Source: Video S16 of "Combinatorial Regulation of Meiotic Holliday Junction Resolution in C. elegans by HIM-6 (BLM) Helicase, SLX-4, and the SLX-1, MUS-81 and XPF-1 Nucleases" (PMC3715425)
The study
The authors combine mutations in worm nucleases (MUS-81, SLX-1, XPF-1, GEN-1), the scaffold protein SLX-4 and the BLM-type helicase HIM-6, and test by genetics, fixed-tissue imaging and live imaging what these proteins do in meiotic recombination.

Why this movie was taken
It belongs to a live-imaging set comparing chromosome movements in wild type, single mutants and double mutants. This one shows a mus-81 single mutant embryo, dissected out and mounted on an agarose pad. The only marker is histone H2B tagged with GFP (HIS-11::GFP, labelled "GFP-Histone"), which makes chromosomes bright on a dark background; the embryo is faintly visible. One panel, grey scale, widefield microscope. The caption says meiosis I and II; the printed clock runs from 0' 00" to 40' 00", about 30 s per frame. No scale bar. The small text at the top of the first frame gives rotation, crop and intensity settings.

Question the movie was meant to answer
How do the chromosomes behave during the meiotic divisions and afterwards in an embryo lacking MUS-81?

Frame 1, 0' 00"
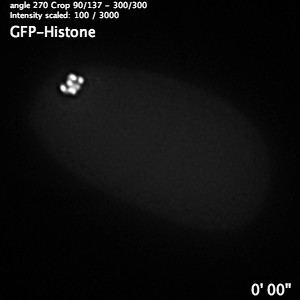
The newly fertilised worm egg still has to finish female meiosis, and its maternal chromosomes are now condensed and gathered close to the cortex at one end of the embryo, most likely the future anterior. HIS-11::GFP shows about five or six compact bodies, one of them dimmer and probably out of focus. This fits the six bivalents expected in *C. elegans*, each a homolog pair joined through a crossover. Their loose, unseparated cluster suggests prometaphase or metaphase I. The acentriolar spindle that should be holding them is unlabelled, and no sperm chromatin is visible, perhaps because it lies outside the focal plane.

In normal worms, anaphase I separates homologs and anaphase II separates sister chromatids; each division discards one set into a polar body. The remaining maternal set then forms a pronucleus that meets the sperm pronucleus. Clean separation at anaphase I requires both cohesin release and prior resolution of the Holliday junctions that link homologous DNA. MUS-81 is one of several nucleases that can cut such joints. The movie therefore tests whether losing it alone leaves chromosomes tethered, as lagging chromatin or bridges, or whether XPF-1, SLX-1 or other activities cover for it. Separate-looking bivalents now cannot reveal whether DNA links persist within each pair.

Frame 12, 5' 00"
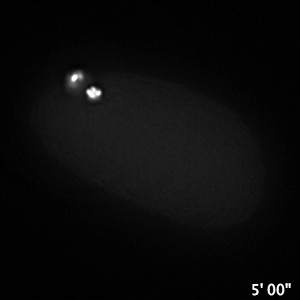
The embryo has gone through what is most likely anaphase I and split its chromosomes into two sets. The bivalents shift only slightly within their cluster until about 1' 30". By 2' 30" they have formed two facing groups, one nearer the cortex, and by 5' 00" the groups are nearly twice as far apart with a dark gap between them. In wild-type worms, separase cuts cohesin between homologs, and central-spindle microtubules push the two sets apart [PMC5684144]; the same machinery probably acts here.

A faint HIS-11::GFP body lies between the groups at 2' 30". At 3' 30" and 4' 00" a similar small body sits on the inner face of the retained set, and by 5' 00" it is part of that cluster. It may be a chromosome that lagged and then rejoined, although tilt could place a chromosome there, and the defocused outer set hazes the gap until 4' 30". No signal spans the gap at 5' 00", so without MUS-81 the homologs appear to separate without a lasting bridge, presumably because other resolving activities suffice. A thin DNA thread could still escape detection.

The outer set now sits at the embryo's edge, probably in the first polar body, though no membrane is labelled. The retained set stays condensed in a tight cluster, as expected before meiosis II.

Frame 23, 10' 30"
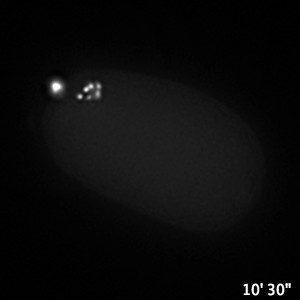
The egg is moving from anaphase I into meiosis II, loosening its retained chromosomes without first enclosing them in an interphase nucleus. HIS-11::GFP shows a tight cluster until about 6' 00", which opens at 7' 00" to 7' 30" and then spreads near the cortex as separate, compact bodies. About six are visible by 10' 30", matching the six sister-chromatid pairs expected after equal homolog segregation, although the changing focal plane makes the count tentative. The chromosomes stay condensed throughout, as in wild-type worms, where no S phase intervenes. The meiosis I spindle is probably being dismantled and a second one assembled around them, making this prometaphase II.

The outer set becomes one compact mass and lies clear of the egg's faint edge, strengthening its reading as the first polar body. No visible chromatin connects it to the retained set. The individual bodies also come apart without visible strands, so losing MUS-81 alone has not left them obviously entangled.

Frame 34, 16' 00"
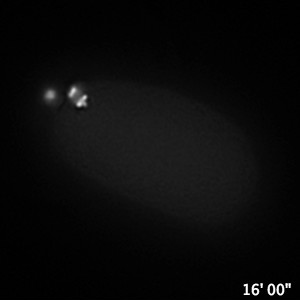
The egg aligns its sister-chromatid pairs for meiosis II and then begins anaphase II. The scattered chromosomes draw together by 11' 30", and from 12' 30" to 14' 00" HIS-11::GFP shows a compact rosette with bodies around a central one. This resembles the end-on metaphase array known in wild-type worms, so an unlabelled spindle has probably captured and aligned them. By 15' 00" they form two facing rows, and by 16' 00" one set lies nearer the cortex and the other deeper inside. The spindle axis may have turned, placing the outer set for expulsion.

Separase probably cuts the remaining cohesin, freeing sisters that spindle microtubules then move apart. Faint signal remains between the sets at 16' 00"; it could be lagging chromatin or out-of-focus chromosomes, as at a similar stage of anaphase I, so whether sisters part cleanly without MUS-81 is still open. The first polar body keeps its chromatin condensed, briefly resolving into several lumps; its dimming is probably due to focus.

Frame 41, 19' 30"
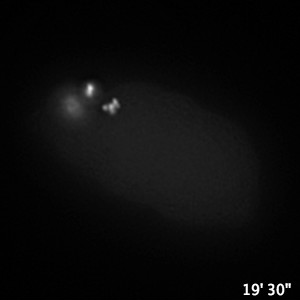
The egg carries anaphase II through, separating the sister chromatids into a set for disposal and a set to keep. HIS-11::GFP shows the gap between them roughly doubling, mostly by 18' 30", and then widening slowly. Elongating midzone microtubules probably drive this, as in wild-type worms. The outer set condenses into a small mass at the embryo's edge, probably entering the second polar body, although no membrane marker shows whether it has pinched off.

The faint signal between the sets persists to about 16' 30", but the gap is dark by 18' 30". This favours transient lagging or out-of-focus chromosomes over a lasting bridge, so sisters appear to part without MUS-81, barring threads too thin to see.

The retained set stays a lumpy, condensed cluster near the cortex, with no pronucleus yet. The first polar body still holds several separate condensed bodies, clearest at 17' 30"; its later blurring is defocus, not chromatin decondensing.

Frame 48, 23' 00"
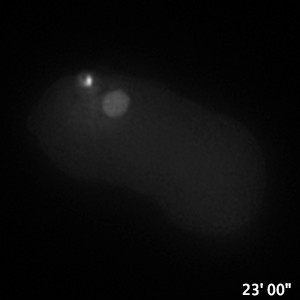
The egg finishes meiosis and rebuilds a nucleus around the maternal set it kept. At 20' 00" HIS-11::GFP still shows clustered lumps; by 20' 30" these have swollen and merged into a lobed body, which becomes a smooth, round female pronucleus by 22' 00" and then barely grows. Falling CDK1 activity probably lets the chromosomes decondense while membrane and nuclear pores reassemble and import swells the nucleus. The same chromatin fills more volume, so the signal dims and evens out.

The lobes coalesce into one nucleus, with no micronucleus or trailing chromatin visible, which strengthens the case that chromosomes segregate without obvious tethering when MUS-81 alone is missing. The second set stays compact at the edge, as expected for a polar body excluded from this nuclear assembly; the first polar body leaves focus.

The embryo also develops a mid-body indentation, perhaps from early actomyosin contractility, though shifting focus contributes. No sperm pronucleus is visible yet.

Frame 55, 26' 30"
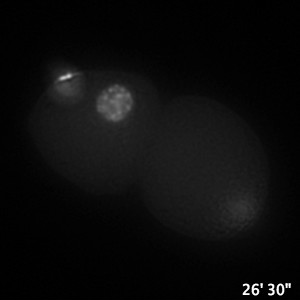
The embryo enters its first cell cycle: the female pronucleus grows and begins to condense its chromatin for mitosis. Its diameter increases by about a third, roughly doubling its volume, probably through nuclear import. The even HIS-11::GFP becomes mottled from about 24' 00" and distinctly granular by 26' 30", as expected when condensin compacts replicated DNA in prophase, although replication itself is not visible. The pronucleus remains round and single near the cortex and has not yet migrated.

The mid-body indentation deepens on both sides by 24' 30", which supports a pseudocleavage furrow. In wild-type worms, sperm centrosomes polarise the actomyosin cortex so that the anterior contracts. A hazy signal brightening at the opposite end is probably the sperm pronucleus below focus, making that end posterior.

The polar-body chromatin flattens into a thin streak along the embryo's edge, perhaps squeezed there. A faint glow beneath it at 26' 30" may be another polar body out of focus, but extra chromatin inside the egg cannot be excluded.

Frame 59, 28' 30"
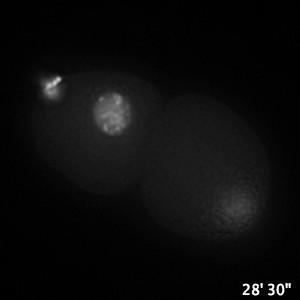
The female pronucleus has begun to leave the cortex while its chromosomes keep condensing in prophase. It holds its place until about 27' 30", then moves inward by roughly a quarter of its diameter by 28' 30", lengthening slightly along that path. In wild-type worms, dynein pulls the maternal pronucleus along microtubules from the sperm centrosomes; that is probably starting here, though it has not yet clearly advanced toward the posterior. HIS-11::GFP gathers into coarser, brighter clumps, several near the nuclear rim.

The hazy posterior signal resolves at 28' 00" into a round, mottled body about the size of the female pronucleus, strongly supporting the sperm pronucleus. Its later blurring is defocus. The pseudocleavage furrow persists between the two pronuclei.

The glow beside the polar-body chromatin sharpens and spreads with focus, as a compact object would, which favours another polar body. The in-focus chromatin resolves into several condensed lumps. Each parental genome still appears to occupy one nucleus, with no micronucleus visible.

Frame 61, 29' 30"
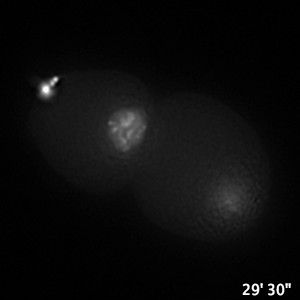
The female pronucleus is now clearly migrating toward the posterior and speeding up. It moves about a fifth of its diameter by 29' 00", then nearly twice as far by 29' 30", bringing it close to the pseudocleavage furrow on a course toward the presumed sperm pronucleus. This fits dynein-driven transport along sperm-aster microtubules, which in wild-type worms brings the parental genomes together. The nucleus changes from oval to slightly angular, perhaps because of pulling forces, though its outline is partly blurred. The sperm pronucleus is defocused, but its centre also drifts inward from the posterior cortex, by roughly a quarter of its diameter over the minute, while the embryo's posterior edge stays put. It therefore appears to be moving too, though the blur makes the distance approximate.

HIS-11::GFP clumps become short, thick threads with darker gaps between them, consistent with condensin compacting individual chromosomes in late prophase. They remain within one nucleus, so the envelope probably still confines them.

The glow beside the lumpy polar-body chromatin sharpens into a separate compact mass, strengthening the reading of two polar bodies and making stray chromatin inside the egg less likely.

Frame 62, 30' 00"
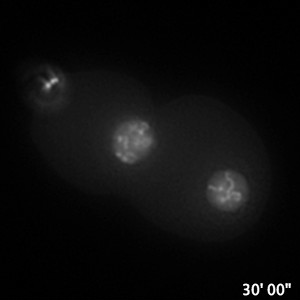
The female pronucleus keeps migrating, covering about another third of its diameter and reaching the neck of the pseudocleavage furrow. This is roughly the pace of the previous 30 s, so it is no longer clearly speeding up. Its path bends toward the embryo's long axis as well as posteriorly, and it rounds up again, so its angular shape was transient or partly a focus effect.

The sperm pronucleus comes sharply into focus, close to the female pronucleus in size and now clearly off the posterior cortex. It lies about half its diameter farther in than when last in fair focus at 28' 00", with the posterior edge nearly unchanged, so it has been moving anteriorly as the female moves posteriorly. Slow inward movement of the sperm pronucleus with its asters before the fast approach is also known in wild-type worms [PMC5838244]. Its HIS-11::GFP forms long, thin, curved threads, showing that paternal chromosomes are also in prophase, probably because both nuclei share the same rising cyclin-CDK activity. Diffuse histone signal still fills each nucleus to a crisp edge, suggesting that both envelopes remain largely intact.

Neither pronucleus has a visible micronucleus beside it. The lower furrow looks shallower, perhaps starting to relax, though the focus shifted.

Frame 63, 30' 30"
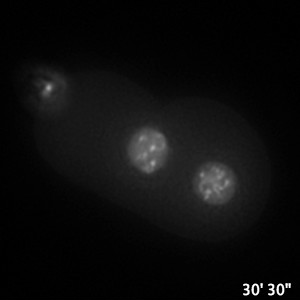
Both pronuclei now move faster toward each other, so the parental genomes are closing on their meeting from both sides. The female pronucleus travels about half its diameter and passes the furrow neck, some 40% faster than in the previous 30 s. The sperm pronucleus moves about a third of a diameter away from the posterior, more than twice its earlier pace, and the gap between them roughly halves. In wild-type worms both pronuclei also switch from slow to fast migration [PMC5838244]: dynein draws the female pronucleus along microtubules from the sperm centrosomes, while forces on those asters carry the sperm pronucleus inward. Both probably act here, though neither microtubules nor centrosomes are labelled.

The pseudocleavage furrow is relaxing: one side has flattened and the other is shallower, as expected when cortical contractility fades around pronuclear meeting.

HIS-11::GFP still shows condensed clumps and threads within diffuse, sharply bounded nuclear signal, so the envelopes probably remain largely intact. The altered chromosome patterns may simply reflect a new focal plane. Neither nucleus trails visible chromatin as it moves.

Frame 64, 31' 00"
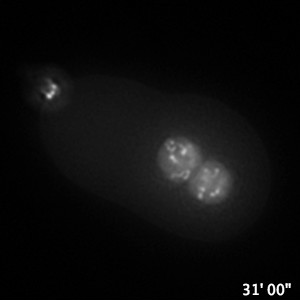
The two pronuclei have met in the posterior half of the embryo, bringing maternal and paternal genomes side by side. The female pronucleus closes most of the gap, travelling about three-quarters of its diameter in 30 s, nearly twice its previous pace. The sperm pronucleus barely moves. In wild-type worms, the female pronucleus also speeds up on nearing the sperm asters, where dynein can engage more microtubules; that probably happens here too. Centrosomes, expected near the junction, are unlabelled.

A narrow dark line still separates the two rounded outlines, and diffuse HIS-11::GFP fills each, so the genomes touch without mixing and the envelopes probably still hold. Condensed threads and clumps lie mainly toward the periphery of both nuclei, perhaps attached near the envelope, though this is one optical plane. No chromatin trails from the fast-moving female nucleus.

The pseudocleavage furrow has almost smoothed out, supporting its expected relaxation around pronuclear meeting.

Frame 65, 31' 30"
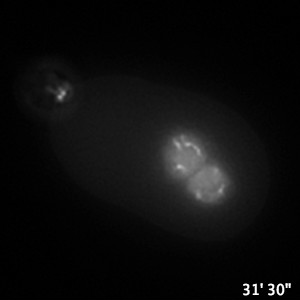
The female pronucleus has all but stopped migrating now that it has docked against the sperm pronucleus. It shifts by less than a fifth of its diameter, against about three-quarters in the previous 30 s. The pair's midpoint hardly moves, so the move back toward the embryo's centre, which follows meeting in wild-type worms, has not clearly begun. The line joining the two nuclei does tilt by about 15°. This could be early rotation of the nuclei with their unlabelled centrosomes, which normally aligns the spindle with the long axis, but settling or refocusing could also explain it.

The nuclei press slightly closer, yet a thin dark boundary and diffuse HIS-11::GFP in each suggest the envelopes still hold. Condensed chromosomes appear as curved threads along the nuclear edges, supporting the peripheral arrangement noted earlier, with no chromatin bridging the two or lying outside them. The embryo's outline is now a nearly smooth oval, so pseudocleavage has relaxed.

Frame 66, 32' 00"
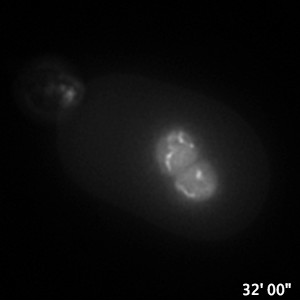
The joined pronuclei have begun to move together toward the embryo's centre, the step that was not yet clear at 31' 30". Their midpoint shifts anteriorly by about a quarter of a nuclear diameter while the embryo's far edge stays put, so this is unlikely to be drift. In wild-type worms, dynein pulling on the centrosomes' astral microtubules centres the pair, and it probably does so here.

The line joining the nuclei tilts only slightly more, turning away from the long axis. That is the direction expected if unlabelled centrosomes at the junction are rotating to align the spindle lengthwise, but the change is too small to be conclusive.

The nuclei flatten against each other along a thin dark seam. Diffuse HIS-11::GFP still fills both, so the envelopes probably still hold. Condensed threads remain mostly near the nuclear edges, with a different subset in focus; none crosses the seam or trails behind the moving pair.

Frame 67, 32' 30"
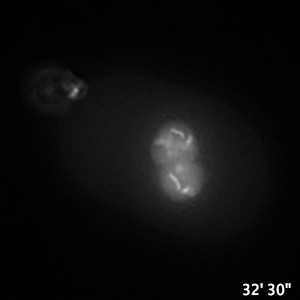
The joined pronuclei keep moving toward the embryo's centre and are now clearly rotating. Their midpoint shifts anteriorly by about another fifth of a nuclear diameter, similar to the previous 30 s. The line joining them turns about 20° farther from the long axis, mainly because the sperm pronucleus swings around the less mobile female one. Continued turning in the same direction makes settling or refocusing a weaker explanation for the earlier tilt. In wild-type worms, cortical dynein pulls astral microtubules to turn the centrosomes onto the long axis before spindle assembly; that probably happens here, with unlabelled centrosomes near the junction.

HIS-11::GFP resolves some chromosomes as smooth, short rods, consistent with further compaction late in prophase, although a different subset is in focus. Diffuse histone still fills both nuclei, arguing against full envelope breakdown. The seam is fainter, but blur there leaves local opening unresolved. No chromatin is left outside the rotating pair.

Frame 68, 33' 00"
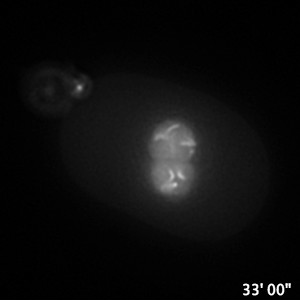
The joined pronuclei have nearly reached the embryo's centre and keep rotating, though more slowly. Their midpoint moves about another 0.15 of a nuclear diameter anteriorly, and the line joining them turns roughly 10-15° farther from the long axis, against about 20° before. The sperm pronucleus again does most of the swinging. If the unlabelled centrosomes sit at opposite ends of the seam, as in wild-type worms, this turn brings them closer to the long axis, where dynein-pulled astral microtubules would position the first mitotic spindle.

The dark seam is distinct again, so its fading at 32' 30" was probably blur rather than the envelopes opening. Diffuse HIS-11::GFP still fills both nuclei to their edges, which argues that nuclear envelope breakdown is still to come. The in-focus chromosomes are discrete short rods or bent bars, consistent with late prophase compaction, and lie mostly away from the seam, although this is one plane. None lies outside the nuclei or bridges them.

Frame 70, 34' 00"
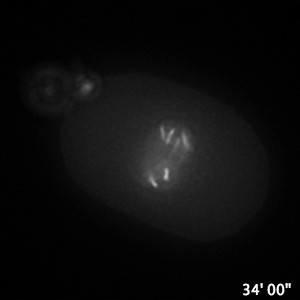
The first mitosis passes from prophase into prometaphase as the nuclear envelopes lose their barrier. At 33' 30" diffuse HIS-11::GFP still fills both pronuclei; by 34' 00" most of it has gone and the cytoplasm is brighter, so unincorporated histone has probably leaked out. Defocus is a poor explanation, because several chromosomes stay sharp. In wild-type worms, mitotic kinases disassemble nuclear pores and lamina, though membrane remnants can persist, and the faint haze here may be histone still dispersing.

The chromosomes are now straight, short rods, still in a maternal and a paternal group with a gap between them. Spindle microtubules, unlabelled here, can presumably now reach them, but no plate has formed.

The pair turns about another 20° and is now nearly perpendicular to the long axis, at the embryo's centre. Centrosomes on either side of the seam would thus lie close to that axis, ready for a lengthwise spindle. No stray chromatin is visible outside the groups, although some chromosomes are out of focus.

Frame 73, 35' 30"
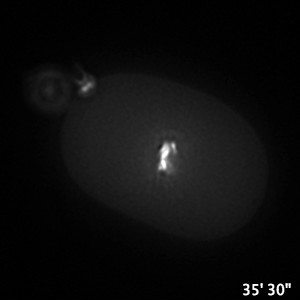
The embryo assembles its first mitotic metaphase plate, bringing the maternal and paternal chromosomes into one array. At 34' 30" they still form two groups, with much of the nuclear haze gone, supporting the earlier reading of envelope breakdown. By 35' 00" rods and dots, some probably rods seen end-on, converge at the embryo's centre. By 35' 30" they form a bright bar about half the earlier span, lying roughly across the long axis, as expected for a lengthwise spindle.

Unlabelled spindle microtubules probably drive this congression. Worm chromosomes are holocentric, so microtubules attach along their length; the rods lying mostly along the plate fit that. One short rod sits slightly to the posterior side, so alignment looks nearly complete.

The two outlying dots seen at 35' 00" are no longer separate, and no chromatin remains away from the plate in this plane. Without MUS-81, the inherited chromosomes can therefore congress; anaphase will test whether they separate cleanly.

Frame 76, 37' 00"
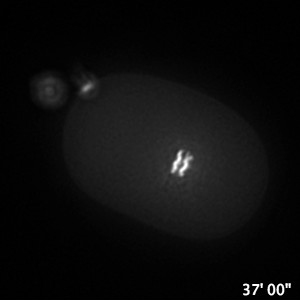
The embryo completes its metaphase plate and then enters anaphase of the first mitosis, separating sister chromatids all along the plate. The outlying posterior rod lies against the plate by 36' 00", and by 36' 30" HIS-11::GFP forms one narrow, kinked bar. By 37' 00" two parallel bars with similar kinks face each other. Separase has probably cut the remaining cohesin. In worms, holocentric chromosomes move broadside, which fits the sister sets keeping matching shapes.

The chromosomes also shift posteriorly: they hold still until 36' 00", move by about 2% of the embryo's length by 36' 30" while still one plate, then by about 6% by 37' 00" as the sisters part. In wild-type worms, stronger posterior dynein pulling through GPR-1/2 and LIN-5 displaces the spindle, preparing an unequal division; that probably happens here. The plate's tilt brings the inferred spindle axis closer to the long axis.

The gap is dark, with no obvious bridge or laggard without MUS-81, but it is still narrow. A short projection from the posterior set points poleward, so it is not an evident tether.

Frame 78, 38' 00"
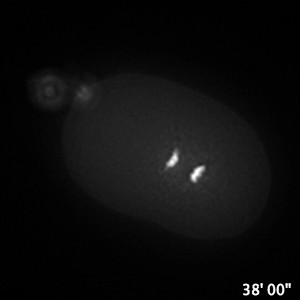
The embryo pulls its sister chromatids well apart in the first mitotic anaphase, fast at first and then more slowly. The distance between the two HIS-11::GFP sets more than doubles by 37' 30", then grows by about another third by 38' 00". The posterior set makes nearly all of the first move, while the anterior set moves outward later. In wild-type worms, cortical dynein pulls the spindle poles apart, more strongly at the posterior, and central-spindle microtubules restrain the separation; both probably act here.

The line between the sets turns toward the long axis as the posterior set swings sideways. This could be the start of wild-type-like spindle rocking, but one swing cannot show oscillation. No cleavage furrow is evident yet.

Both sets shorten into compact, slightly curved bars. A faint bulge facing the gap at 37' 30" is gone by 38' 00", and the gap is dark. Without MUS-81, these sisters therefore separate without an evident bridge or laggard. A faint tail on the anterior set points away from its partner, so it is not an obvious tether.

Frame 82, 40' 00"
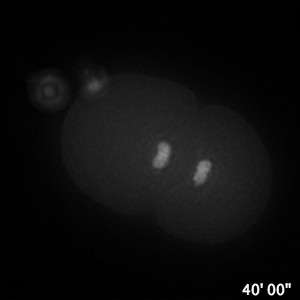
The embryo exits its first mitosis, starting cytokinesis while its two chromosome sets begin turning back into nuclei. The sets move apart by about another half, more and more slowly. The line joining them swings back by about 7° at 38' 30", reversing the earlier swing, and then holds; this one back-and-forth fits brief spindle rocking as in wild-type worms but is too short to prove it. Shallow furrows appear on both sides by 38' 30" and deepen, but have not met by 40' 00". The cleavage plane lies between the sets, roughly perpendicular to the line joining them, as expected where spindle signals activate RhoA and an actomyosin ring. It sits slightly posterior of centre, leaving the larger prospective cell anterior, the AB/P1 asymmetry of wild-type worms.

HIS-11::GFP stays in bright bars until 39' 00"; by 39' 30" these dim and broaden, and by 40' 00" they are swollen, fairly even bodies. Falling CDK1 activity probably permits decondensation and envelope reassembly, though neither is labelled.

The gap stays dark, with no chromatin visibly caught by the furrow and no lasting micronucleus in this plane. In this embryo, chromosomes therefore pass through both meiotic divisions and this mitosis without lasting tethering, suggesting other activities largely cover for MUS-81, though brief lagging and ultrafine links cannot be excluded.

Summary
A fertilised worm egg completes female meiosis, rebuilds maternal and paternal nuclei, and divides. HIS-11::GFP shows about six bodies, probably bivalents, at 0' 00". They form two groups by 2' 30", with a dark gap between them by 5' 00" (anaphase I), and the outer set probably becomes the first polar body. The retained chromosomes stay condensed, spread by 10' 30", realign, and separate again from 15' 00" (anaphase II). The kept set swells into one round pronucleus by 22' 00", which grows and condenses its chromatin from about 24' 00" to 26' 30". It migrates from 28' 30" while the sperm pronucleus also moves inward, and the two meet at 31' 00"; the pair then centres and rotates. Diffuse nuclear histone disperses at 34' 00" as the envelopes probably open, a metaphase plate forms by 35' 30", and sisters separate at 37' 00". By 40' 00" the two sets are decondensing while a furrow ingresses. Unlabelled separase, spindle microtubules, dynein and actomyosin probably drive these steps, as in wild-type worms.

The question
The movie answers the question partly. Without MUS-81, this embryo carries out both meiotic divisions and the first mitosis with no lasting bridge or micronucleus. Brief lagging is not excluded: a faint body lies between the sets at 2' 30" and probably joins the retained set by 5' 00", and signal between the meiosis II sets at 16' 00" is gone by 18' 30". In the paper's wild-type movie the gaps look darker early in each anaphase, but the view there is more side-on, so tilt and defocus could explain the difference. The retained chromosomes come apart individually at 10' 30", one smooth pronucleus forms by 22' 00", and the mitotic gap is dark from 37' 00" to 40' 00". This suggests that other resolving activities largely suffice, though their action is inferred. Other work agrees: *mus-81* single mutants lay smaller broods without high embryonic lethality [PMC3715453], whereas blocking both the SLX-1/MUS-81 and HIM-6/XPF-1 pathways leaves chromosome linkages in meiosis I [PMC6007928]. This is one embryo, with changing focus, tentative chromosome counts, and no way to detect ultrafine threads or faulty crossover resolution.

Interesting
1. Both reforming nuclei look bent or two-lobed at 40' 00". Maternal and paternal chromosomes may still lie side by side; in worms they normally merge into one nucleus, and a persisting envelope instead gives paired nuclei [PMC7544505]. A bent chromosome bar is the simpler alternative: the wild-type movie ends with elongated, smoother nuclei. Confidence is low. Mating to males with a differently tagged histone, plus an envelope marker, would test this.

2. Between 31' 00" and 34' 00", one polar body keeps its place while the other travels inward with the embryo's retracting anterior surface, by nearly a fifth of the embryo's length. The first probably lies in the outer eggshell layer and the second inside the permeability barrier, as known in wild type [PMC5603424]. Confidence is moderate. Membrane and eggshell markers in z-stacks would test it.

3. The first polar body's chromatin resolves into several lumps at 14' 30" to 15' 00" and again at 17' 00" to 18' 00", around anaphase II. It may retain cell-cycle activity and attempt its own sister separation; refocusing could mimic this. The wild-type movie shows similar lumps during anaphase II, so this is unlikely to come from losing MUS-81. Confidence is low. Z-stacks with cohesin and tubulin markers would decide.

